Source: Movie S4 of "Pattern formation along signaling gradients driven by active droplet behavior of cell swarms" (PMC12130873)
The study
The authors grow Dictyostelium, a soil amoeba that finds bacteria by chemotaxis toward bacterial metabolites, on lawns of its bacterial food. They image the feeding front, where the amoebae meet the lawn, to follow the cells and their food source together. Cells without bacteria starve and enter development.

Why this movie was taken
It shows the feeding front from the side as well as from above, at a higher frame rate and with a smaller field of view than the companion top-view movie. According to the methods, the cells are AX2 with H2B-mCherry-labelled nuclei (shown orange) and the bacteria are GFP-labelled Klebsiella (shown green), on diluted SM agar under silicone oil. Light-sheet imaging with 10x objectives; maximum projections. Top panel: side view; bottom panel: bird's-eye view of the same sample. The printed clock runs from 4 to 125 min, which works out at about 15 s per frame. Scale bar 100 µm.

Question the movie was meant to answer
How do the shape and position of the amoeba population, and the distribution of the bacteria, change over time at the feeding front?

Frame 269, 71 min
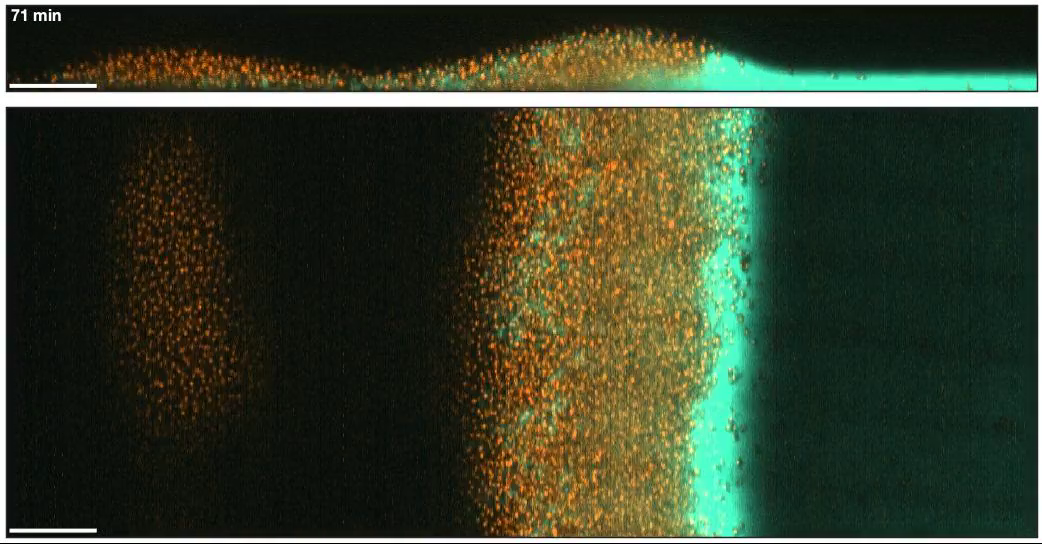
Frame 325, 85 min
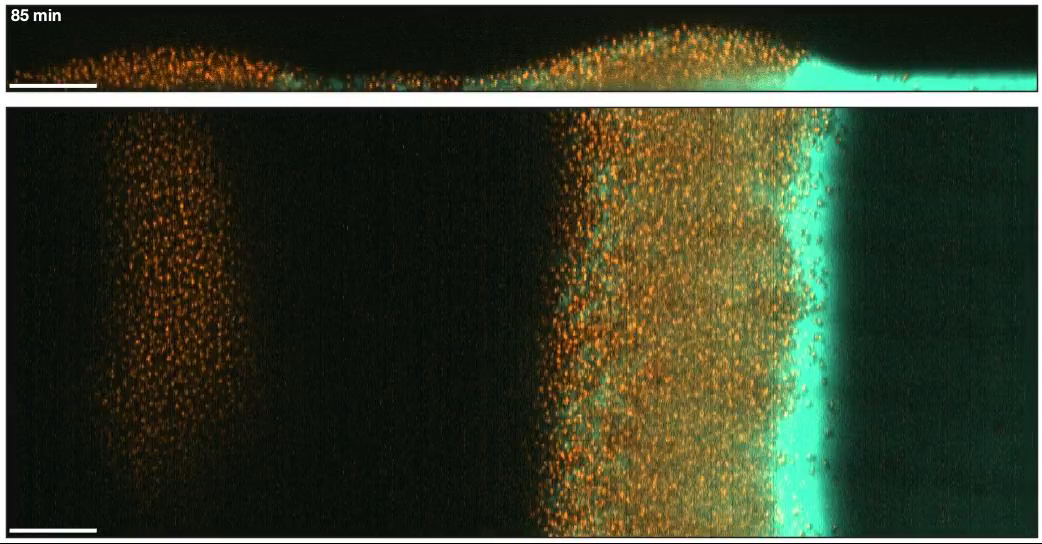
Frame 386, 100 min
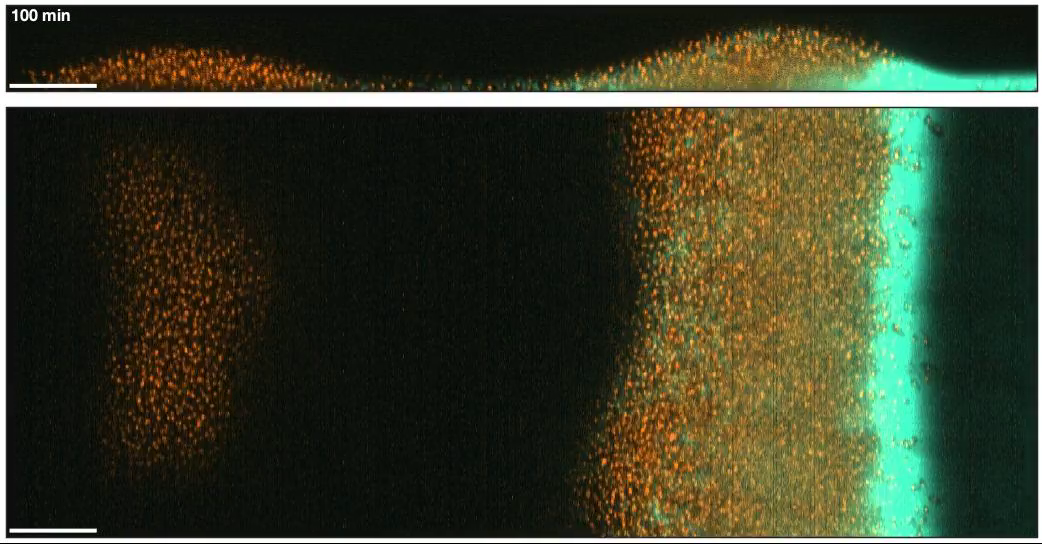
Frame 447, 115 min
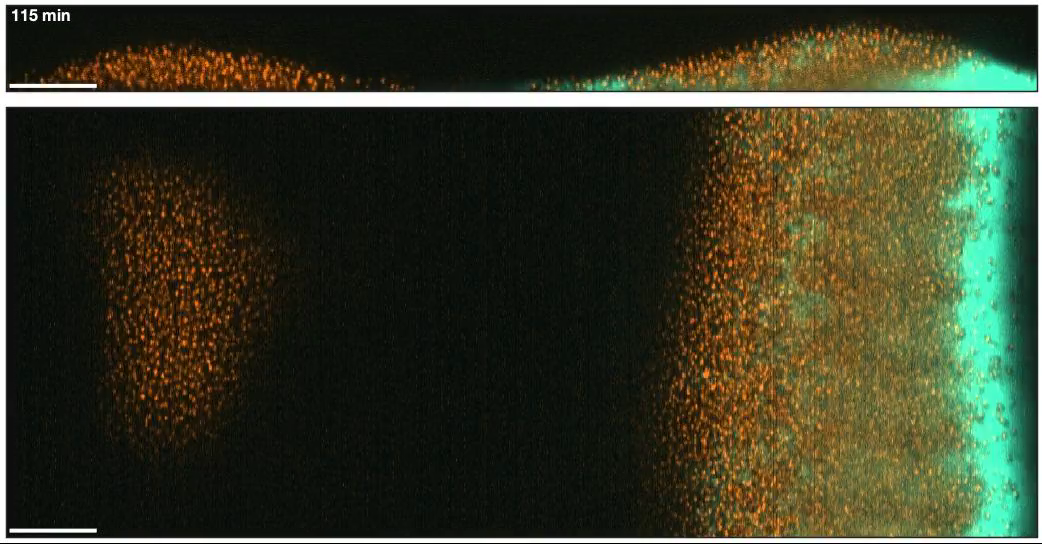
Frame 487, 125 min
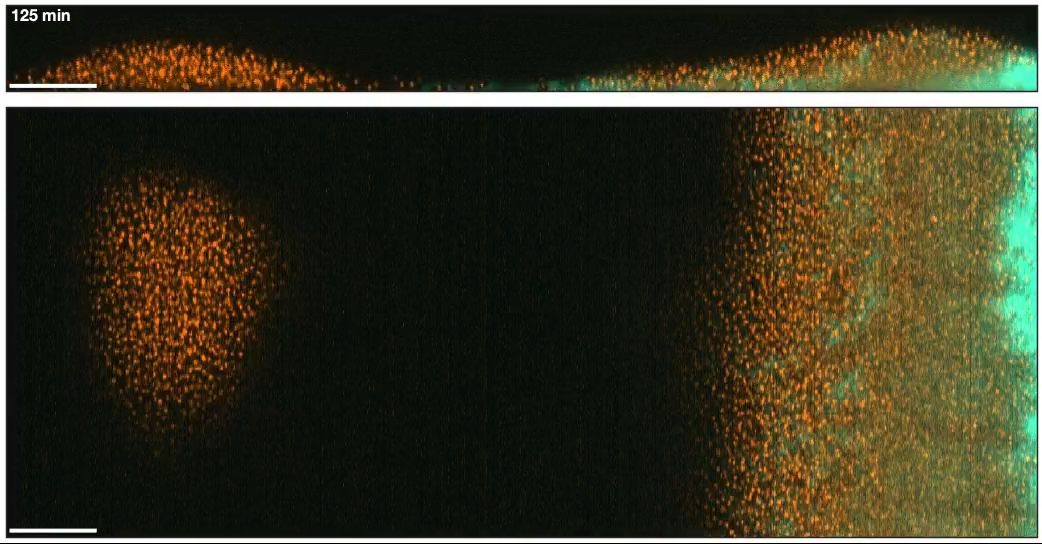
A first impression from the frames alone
Shed amoebae round up into a taller dome without streams or closer nuclear packing. Seen: the visible patch shortens from about 380 to 295 µm, becomes rounder, and its hump rises slightly, while surface nuclei keep about the same spacing and no streams appear. Known: starvation-induced cAMP aggregation usually needs hours and often forms streams. Inference: the group may behave like a cohesive active droplet that minimises its edge by cell-cell adhesion or an effective surface tension, before developmental signalling begins. Capillary forces at the oil interface are an alternative.

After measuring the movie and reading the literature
Left-behind amoeba clump rounds into a dome
A ridge of amoebae left behind by the feeding swarm shortens, widens and rounds into a slightly taller dome within about 30 minutes, a behaviour the source paper already reports and attributes to droplet-like surface tension.

As the amoeba swarm advances into its bacterial food it leaves a ridge of cells behind. The first reader noticed that this ridge rounds into a taller dome without streams or closer nuclear packing. In the one detached clump of this movie, that is what the pixels show.

Between about frames 352 and 478 the patch shortens from 402 to 305 µm and widens from 167 to 217 µm; its aspect ratio falls from 2.6 to 1.5 at a fixed threshold, with the same trend at two relative ones. In the side view it rises from 51 to 59 µm. Surface nuclei stay 7.55-7.88 µm apart, by a measure that does detect an artificial 20% stretch.

Several measurements do not fit a simple droplet of fixed volume. Direct inward flow of both ends was not resolved. The visible loss at the ends covers only about a quarter of the brightness gained in the middle, so stray cells may join or nuclei may appear brighter. The patch first lengthens and touches the image edge.

Rounding recurs, though not in every track. In Movie S3, 5 of 10 tracks end nearer round, one hardly changes, three are not clean detached clumps, and one that looks detached elongates. In oil-free Movie S2 a long clump necks into two round ones. In Movie S1 at least two elongated clumps of cells lacking the cAMP-making enzyme become round. These comparisons argue against oil capillarity and cAMP aggregation as necessary causes.

The best explanation, at about 80%, is a cohesive fluid-like clump relaxing under an effective surface tension. The shape change is seen; the tension and its origin in cell adhesion are inferred, and nothing here measures either.

This is already the source paper's argument. Its text says patches "round up into isolated domes", and that the rounding implies a surface tension and motivates the active-droplet model. Figures 1, S1, S3 and S4 show rounding or settled round clumps, with a contact angle of 32.5° in five clumps, and Figure S6 plots the side profile of what appears to be this shedding event. The paper also reports that cAMP is needed for dispersal, not formation, and similar deposition without oil. The nearest other paper opened describes compact round Dictyostelium aggregates under liquid, set by adhesion and oxygen.

What is left is one clump's time course and its unchanged surface spacing, a minor addition to a published result.

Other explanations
1. Recruitment of cells from the dim low layer, or display and depth effects, giving part of the shape change. For: visible end loss covers only about a quarter of the central gain. Against as sole cause: three thresholds agree and width and height rise. About 10% as main cause; quite likely a contributor to the brightening.

2. cAMP aggregation. Against: acaA- clumps round; the paper says cAMP is needed for dispersal, not formation; no streams seen. Detrended length has most power at 20 and 10 min, with no dominant 5-7 min period, but this test had no positive control. About 3%.

3. Capillary force at the oil interface. Against: rounding occurs in oil-free macrophotography and the SI states the same deposition with and without oil. A thin water film is not excluded. About 4%.

4. Oxygen or density cues that gather cells, as modelled for submerged aggregates (PMC9925768). Not tested. About 3%.

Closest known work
PMC12130873 (source; opened): same clumps, same rounding, same surface-tension reading, with contact angle, acaA- and oil-free data. Left as new: only the time course of this one clump and its constant surface spacing.

PMC9925768, Microphase separation of living cells (opened in passages): Dictyostelium in submerged nutrient medium forms compact, roughly circular aggregates (radius about 100 µm), by adhesion balanced against an oxygen effect. Same: cohesive round domains in fed cells. Differs: submerged, no bacterial lawn, no shedding.

PMC8378850 (collective aerotaxis; abstract in search only, not opened): related collective movement, no clump rounding in the abstract.

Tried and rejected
Window-by-window block matching (median correlation 0.27) was dropped. Ensemble displacement maps picked up the front's advance of about 1 px per frame but not inward flow in the clump. The first side height jumped to 80 after frame 386 and was redone with clock and scale bar masked. Reading the signal rise as cell gain was dropped after the budget. An earlier statement that all non-rounding S3 tracks are attached or splitting was dropped after viewing them. S3 outlines are inflated late by brightening, and most track areas grow. A viscous-droplet fit was not tried: one clump, no volume, one end at the image edge. Searches: checks.

